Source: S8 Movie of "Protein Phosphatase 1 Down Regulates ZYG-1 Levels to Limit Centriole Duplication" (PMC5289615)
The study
The authors ask whether PP1 and its regulators have a role in centriole duplication in the early worm embryo. They lower PP1 activity by mutation or RNAi and follow centrosomes, chromosomes and spindles, mostly by live spinning disk confocal imaging.

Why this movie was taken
It belongs to the experiments in which the two PP1 catalytic subunits expressed in embryos, GSP-1 and GSP-2, are depleted together. Worms were fed a 50:50 mix of the two RNAi bacteria from the L4 stage for 28 h before analysis. Embryos express GFP::histone (green, chromosomes and nuclei) and mCherry::SPD-2 (red, a protein of centrioles and of the surrounding pericentriolar material, so it marks centrosomes). Microtubules are not labelled. Single panel, no control alongside. The printed clock runs from 00:00 to 31:05, probably min:s, over 32 frames (about 1 min apart). Scale bar 10 µm. The embryo stage is not stated.

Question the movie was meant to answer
When both PP1 subunits are depleted, how do centrosomes behave, and how are the chromosomes arranged relative to them, as cells divide?

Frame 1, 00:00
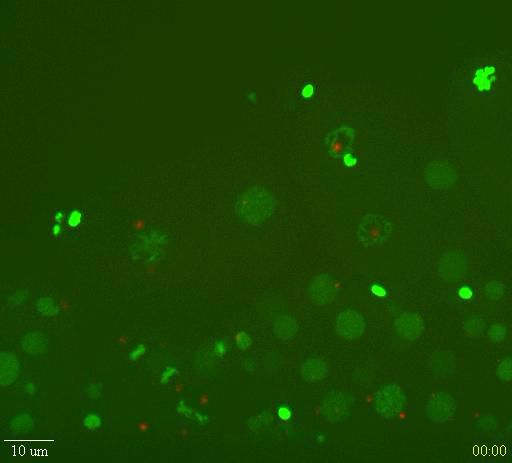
The system is the dividing *C. elegans* embryo, where each centrosome is built around a centriole pair and its surrounding material, both containing SPD-2. Normally each centriole templates one daughter per cycle under the kinase ZYG-1, so a mitotic cell has two centrosomes and a bipolar spindle that aligns its chromosomes on one plate. PP1 is a phosphatase, and removing GSP-1 and GSP-2 tests whether it helps set that number. Too few centrosomes should give monopolar spindles, too many multipolar ones. PP1 also acts in meiosis and chromosome segregation, so abnormal chromatin need not trace to centrioles.

Several embryos share the field. The large nuclei belong to two young ones: a two-cell embryo about 48 µm long, and beside it an embryo with four nuclei. The small, crowded nuclei belong to older embryos. In the two-cell embryo the anterior cell, AB, has condensed chromosomes between a strong and a faint centrosome, while the posterior cell, P1, is still in interphase. In the four-cell embryo two nuclei have threads ringing a single SPD-2 focus, either one pole or a spindle seen end-on; one frame cannot decide. Among the small nuclei, one has SPD-2 spots on two sides, one bar between two foci looks like a metaphase plate, and two parallel bars about 8 µm apart, with foci on their outer sides, look like late-anaphase sister sets. The compact, intense histone bodies are probably polar bodies or meiotic chromatin.

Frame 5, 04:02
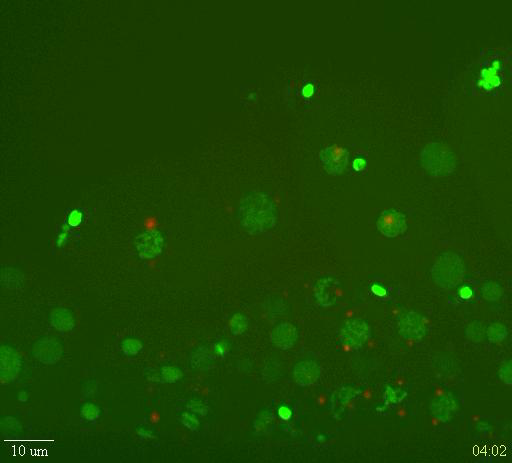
Mitosis is advancing in all these embryos, and the first sign of extra centrosomes comes from the small cells. In the four-cell embryo, the two chromosome sets ringing a single SPD-2 focus draw in together into compact masses with the focus still over or beside them. Their pairing and timing suit the two AB daughters, whose spindles are viewed end-on in wild-type embryos too, so a bipolar spindle with its second pole out of focus fits at least as well as a monopolar one. In the two-cell embryo, AB compacts its threads beside the strong centrosome, with the faint one still opposite, and the P1 nucleus turns grainy between two SPD-2 foci, probably entering prophase.

Among the small nuclei, a group condenses almost together. Some have about three SPD-2 foci, and the nucleus flanked by two at the start lost its round outline by 02:02 and is now branched chromatin among three or four. This suggests extra centrosomes pulling chromosomes several ways, though crowding may lend some foci from neighbours. The two parallel bars have rounded up as daughter nuclei do at mitotic exit, and the plate beside them has just split into two parallel sets, an ordinary early anaphase.

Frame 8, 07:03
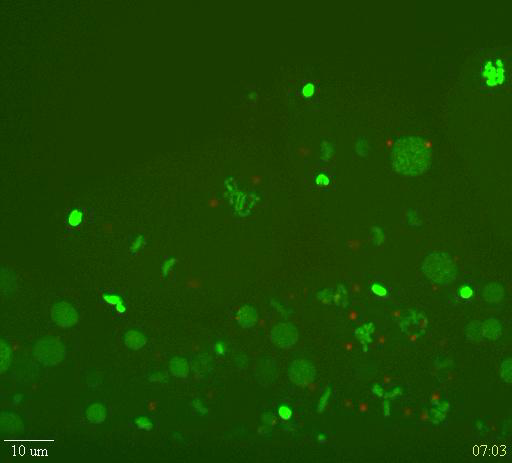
Two kinds of spindle now separate clearly. The two chromosome sets that ringed one SPD-2 focus have each split into two masses that move apart, so they were bipolar plates seen end-on, with the second pole out of focus. AB formed a straight plate between its strong and faint centrosomes and has completed early anaphase as two clean parallel sets. P1, the large central nucleus, has broken down its envelope and is gathering its chromosomes between two foci, in prometaphase, several minutes behind AB; AB also leads P1 in wild type.

Among the small nuclei, several spindles are multipolar. The branched chromatin has settled into a stable three-armed Y with an SPD-2 focus between each pair of arms, as expected when three poles capture sister kinetochores pairwise and build three joined plates. Two neighbours condense among about three foci each, and a third, a bent bar among about four foci, is starting to part into two masses. An adjacent bar looks like an ordinary plate. Centriole overduplication, perhaps from excess ZYG-1, would explain this; failed cytokinesis is an alternative, though it typically leaves four centrosomes.

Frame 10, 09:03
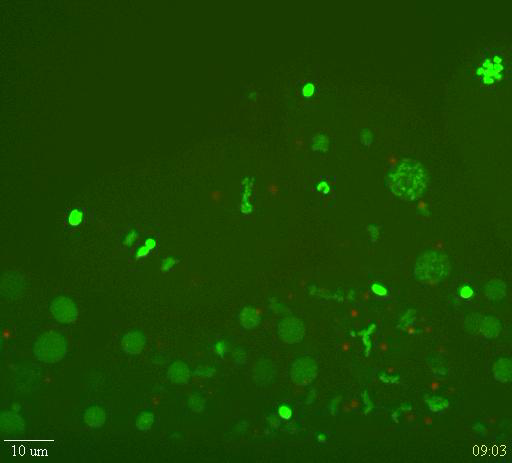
The tripolar spindle has now gone through anaphase. Within a minute the stable Y came apart into three curved chromatin sets, which then kept separating, each presumably toward its own centrosome. This fits three joined plates: each pole pulls sisters from the two plates it borders, giving bent sets. The split came about 6 minutes after envelope breakdown, so the extra pole did not block loss of cohesion, but a three-way split will probably leave unequal chromosome complements. A neighbour has now settled into its own Y among three SPD-2 foci, so this is no isolated accident. In another small cell, the bent bar among about four foci has split unequally: one set is compact, the other drawn out into a strand nearly 9 µm long, as if pulled toward two poles at once, though a chromatin bridge could look similar. The ordinary plate beside them split into two sets.

The large cells stay bipolar. P1 gathered its chromosomes from a bent band into a straight plate between two foci that have moved apart, while the other two cells of the four-cell embryo condense into threads with centrosomes on opposite sides. Between the separated AB sets lies a compact chromatin body, probably the second polar body, which AB cells normally engulf [PMC11581207].

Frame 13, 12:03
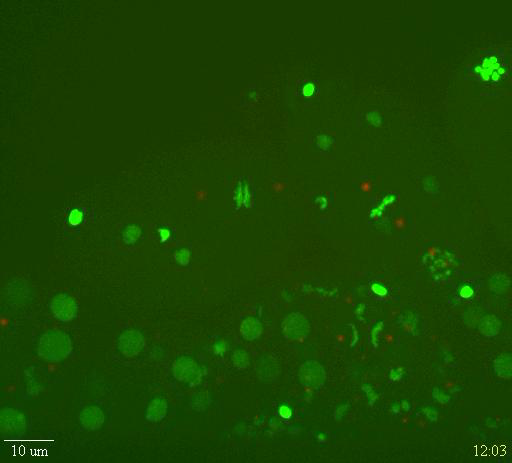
A second tripolar spindle has now segregated its chromosomes. The lopsided Y noted earlier held its shape, then its arms thickened and seemed to double as sisters came apart. Within the next minute it resolved into three sets: two bent ones, each with an SPD-2 focus on its outer side, and a smaller set near a fainter third focus. Like the first, it took about 6 minutes from envelope breakdown to the split. The repeat strengthens the view that all three centrosomes are working poles. The size difference suggests unequal chromosome shares, though tilt could contribute. The stretched chromatin strand in the neighbouring cell is still about 9 µm long. A nearby small cell split one plate into two parallel sets, so extra poles do not affect every division.

The large cells remain bipolar. The P1 plate tightened and has just split into two parallel sets. In the four-cell embryo, a prophase nucleus went from threads to a two-lobed band, then to a narrower but still uneven plate between two strong centrosomes, within about two minutes, implying nuclear envelope breakdown and rapid congression. Earlier daughter sets are rounding into nuclei, consistent with mitotic exit. These two- and four-cell embryos may simply be too young for extra centrioles to have accumulated.

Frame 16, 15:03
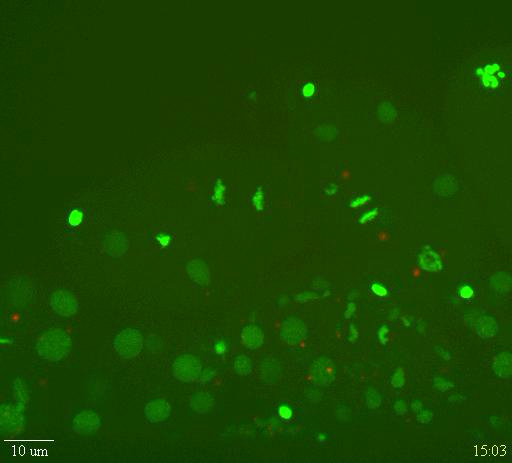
The large cells run three stages of a normal bipolar mitosis side by side. The central cell's (P1's) sister sets separated fastest in the first minute, then slowed at roughly 8 µm apart and grew fuzzier as exit began. In the four-cell embryo beside it, the uneven plate straightened over the next two minutes, then split cleanly while its two centrosomes moved farther apart, fitting spindle elongation. Nearby, condensed threads opened into a ring around two SPD-2 foci and then contracted, with the foci now on opposite sides: probably envelope breakdown and early spindle capture. Earlier daughter nuclei swell and dim as chromatin decondenses.

In the small cells, the second tripolar division is exiting. Its three sets stay separate, shorten and smooth, with no sign of merging into two, while SPD-2 beside them fades, probably as pericentriolar material disassembles. Whether three daughter cells form is unseen without a membrane marker. A round neighbouring nucleus gains two strong SPD-2 foci, either maturing centrosomes or ones drifting into focus.

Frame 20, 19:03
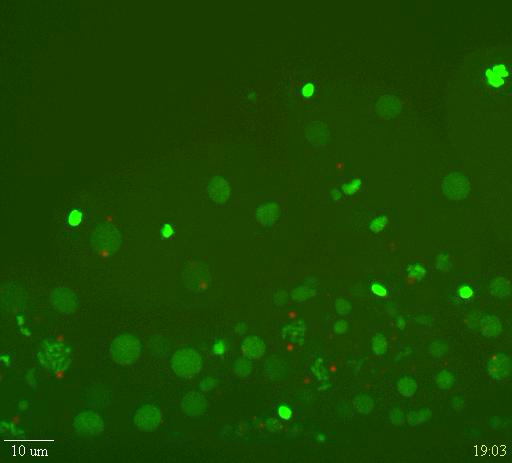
The large cells are closing one mitosis and preparing the next. In the four-cell embryo, the sister sets that had just split at 15:03 moved from about 3.5 to 6.5 µm apart in the first minute, then crept to about 8.5 µm. SPD-2 beside them faded and, at one pole, began to break into small pieces, consistent with disassembly of pericentriolar material. The small chromatin body now touching one of these sets is the polar body that has drifted through this embryo since the start, not a lagging chromosome. P1's sister sets rounded into smooth nuclei. The contracted chromatin ring, probably a plate seen tilted, separated after 17:03 into a bright and a dimmer set along the axis of its two foci. One AB daughter nucleus has swollen and gained SPD-2 foci on opposite sides: two centrosomes, the normal number for the next mitosis.

Among the small cells, three nuclei condense into threads. Each lies between two opposed SPD-2 foci; one of them has become an irregular mass with another focus close by, but that focus sits at a neighbour's pole, so all three look bipolar. Several small, separate chromatin sets have rounded into nuclei of unequal size, so reformation does not wait for normal chromosome sharing, although focal depth may exaggerate the differences.

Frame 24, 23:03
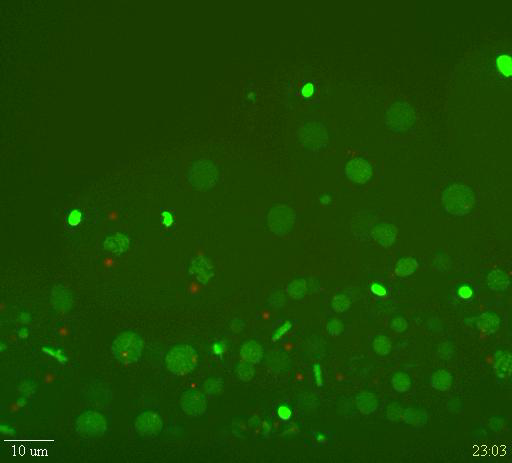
The small cells show that not every division here is multipolar. The irregular chromatin of 19:03 aligned within about two minutes into a straight plate between two opposed SPD-2 foci, and the nucleus condensing beside it did the same. Another small nucleus is now condensing beside SPD-2 foci.

Among the larger cells, a nucleus in a neighbouring older embryo has congressed into a bipolar plate, though with a small side projection. The two AB daughters, now in a four-cell embryo, passed from smooth to threads to irregular clusters as their SPD-2 foci brightened and moved outside the chromatin, fitting prometaphase after envelope breakdown. One of them also showed a faint third focus at 21:03 and 22:03, so a hidden extra pole is possible.

The sister sets of the plate that split at 15:03 decondensed into nuclei while SPD-2 beside one broke into tiny spots and faded. The small body next to that nucleus is the drifting polar body; it stays compact and merely dims, so it gives no evidence of a lost chromosome.

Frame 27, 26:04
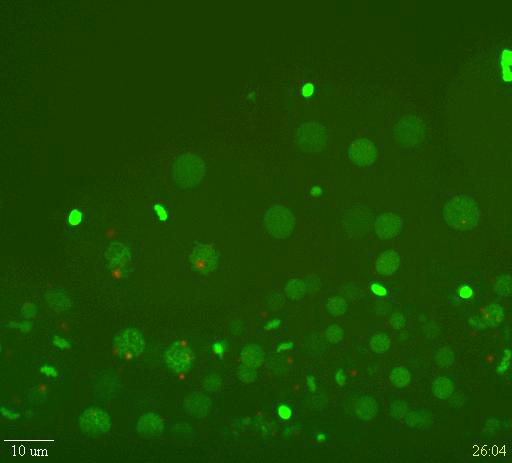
The bipolar spindles passed into anaphase while the two AB daughters remain unresolved. Both small-cell plates split by 24:04, and their sister sets are now about 5-6 µm apart. The plate with a side projection straightened, then split by 25:04; its sets moved from about 2.8 to 6 µm apart within a minute. In these three cells the split came 4-5 minutes after envelope breakdown. A nucleus at the field's edge also went from threads to a plate.

The two irregular clusters have stayed in apparent prometaphase, one for about 4 minutes and the other for about 3. One went from a bent band to a rounded mass; the other briefly looked like loose parallel bands, then a mass overlying an SPD-2 focus. Other large cells needed about 2-3 minutes to reach a plate, so any delay is still small. Elsewhere PP1 stabilises kinetochore attachments against Aurora B, so its loss could slow alignment, but a hidden third pole, or a rotating spindle seen from changing angles, would look similar.

Two larger nuclei beside the small cells became thread-like in prophase. One now has opposed SPD-2 foci plus a faint third at its edge, so extra centrosomes may not be confined to small cells.

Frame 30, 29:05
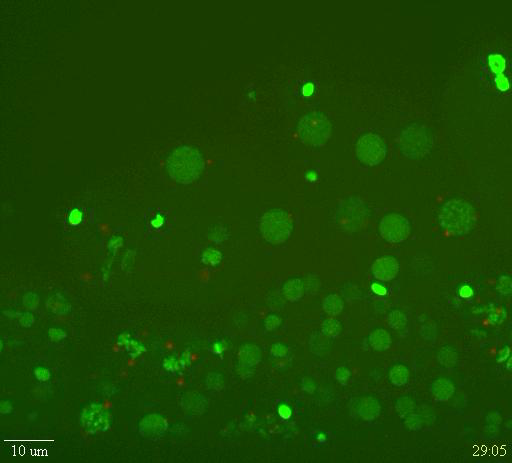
Extra spindle poles now look likely in larger cells too. The two nuclei in prophase beside the small cells have broken down into branched chromatin. One shows three SPD-2 foci around its bent arms, so the faint third focus at 26:04 was probably real, and the other has three or four. Uncaptured chromosomes would look irregular, but several competing poles fit better.

The two slow large-cell clusters have entered anaphase, so any alignment delay did not become arrest. One compacted, then split into a bright and a dim set at different depths, as in a tilted bipolar spindle. The other narrowed to a band, then split, but both visible foci lie on the same side: the nearer set stretches between them, while the fainter one moves away, perhaps toward an unseen third pole. A lagging bridge is an alternative.

Other large nuclei swell and gain SPD-2 foci. One turns grainy beside two clear foci and a faint possible third. Small-cell sister sets round into nuclei.

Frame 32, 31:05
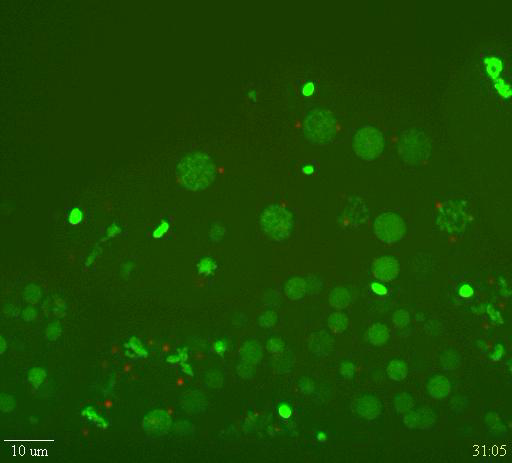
Supernumerary poles are now visibly shaping spindles, in large cells as well as small. One branched mass beside the small cells resolved into a three-armed Y with an SPD-2 focus in each gap, a third likely tripolar metaphase; its neighbour remains irregular among several foci. A nearby prophase nucleus broke down and formed a straight plate between two foci within two minutes, so alignment can be quick when there are two poles.

In the large cell with two foci on one side, the nearer chromatin set has drawn out into two lobes joined by a thin strand, while the fainter set moved farther off. This favours three-way pulling, though a lagging bridge is still possible. Another large nucleus condensed into threads with three spaced foci, making its third centrosome convincing. Others condense with one or two visible foci.

Centriole overduplication after PP1 loss fits these extra poles, but one movie without a control or centriole counts cannot exclude failed cytokinesis.

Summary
Each SPD-2-marked centrosome acts as a spindle pole, so centrosome number sets how chromosomes are arranged and divided. With PP1 depleted, bipolar and multipolar divisions run side by side in embryos of different ages.
- 00:00–07:03: Small cells of older embryos condense beside two to four SPD-2 foci. In the four-cell embryo, chromosomes ringing one focus later split in two: end-on bipolar spindles, not monopolar ones.
- 07:03–13:03: Small cells form Y-shaped plates with a focus in each gap. One Y has split into three curved sets by 08:03, a second by 12:03; a third cell with about four foci draws one set into a strand about 9 µm long.
- 05:02–19:03: Both cells of the two-cell embryo, and the cells of the four-cell embryo, divide into two sets between two foci. SPD-2 fades as they exit, and small-cell sets round into unequal nuclei.
- 23:03–26:04: Two small-cell nuclei and one larger one split as ordinary plates.
- 26:04–31:05: Larger nuclei show third foci. One forms a Y, its neighbour stays irregular among several foci, and one AB daughter splits in a way that looks three-way. The late Y is not seen to divide.

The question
The movie answers it partly. It shows clearly that some cells have more than two SPD-2 foci and that chromosomes arrange accordingly: Y-shaped plates with a focus in each gap (07:03, 09:03, 31:05), followed by three-way segregation (08:03, 12:03). Other cells have two centrosomes and a straight plate that splits in two (10:03–12:03, P1). In both young embryos the first divisions seen are bipolar and suspected third foci appear only in the next cycle, so the defect probably builds up over successive divisions.

The movie does not show how the extra foci arise. Centriole overduplication fits best. Failed cytokinesis is less likely where AB's two well-separated daughters follow a clean division, but it and fragmented pericentriolar material remain possible elsewhere. There is no control, membrane or microtubule marker, and crowding and focal depth make some counts uncertain.

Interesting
1. Tripolar spindles enter anaphase with little delay. Both Y spindles split about 6 minutes after envelope breakdown, against about 4–5 minutes in seven bipolar divisions timed the same way (sampling 1 minute). Probably every chromosome can attach to two of the three poles, which satisfies the checkpoint at the cost of aneuploidy. I am fairly confident of the timing, not of the mechanism. Test: repeat at higher time resolution, with and without MDF-1/Mad1, and count chromosomes per set.

2. The two AB daughters of the youngest embryo take about 6–7 minutes from breakdown to anaphase (21:03–29:05). One has a faint third focus early and ends as two lobes joined by a strand plus a separate set, so a third pole is the simplest reason. The other shows only two foci, so PP1 loss may also weaken kinetochore attachments. Confidence is low. Test: three-dimensional imaging with tubulin and kinetochore markers, scoring only confirmed bipolar spindles.

3. A cluster of about eight compact, bright chromatin bodies lies at one end of a separate embryo or oocyte at the field's edge. It contracts into one mass by 21:03, partly leaves the field, and by 31:05 is a ring beside a short chain. Six bivalents would be normal in meiosis I, so some may have come apart; GSP-2 is needed for meiotic segregation [PMC6456222]. Confidence is low, because the bodies overlap and the cell is partly out of view. Test: film meiosis in utero with tubulin and cohesin markers.

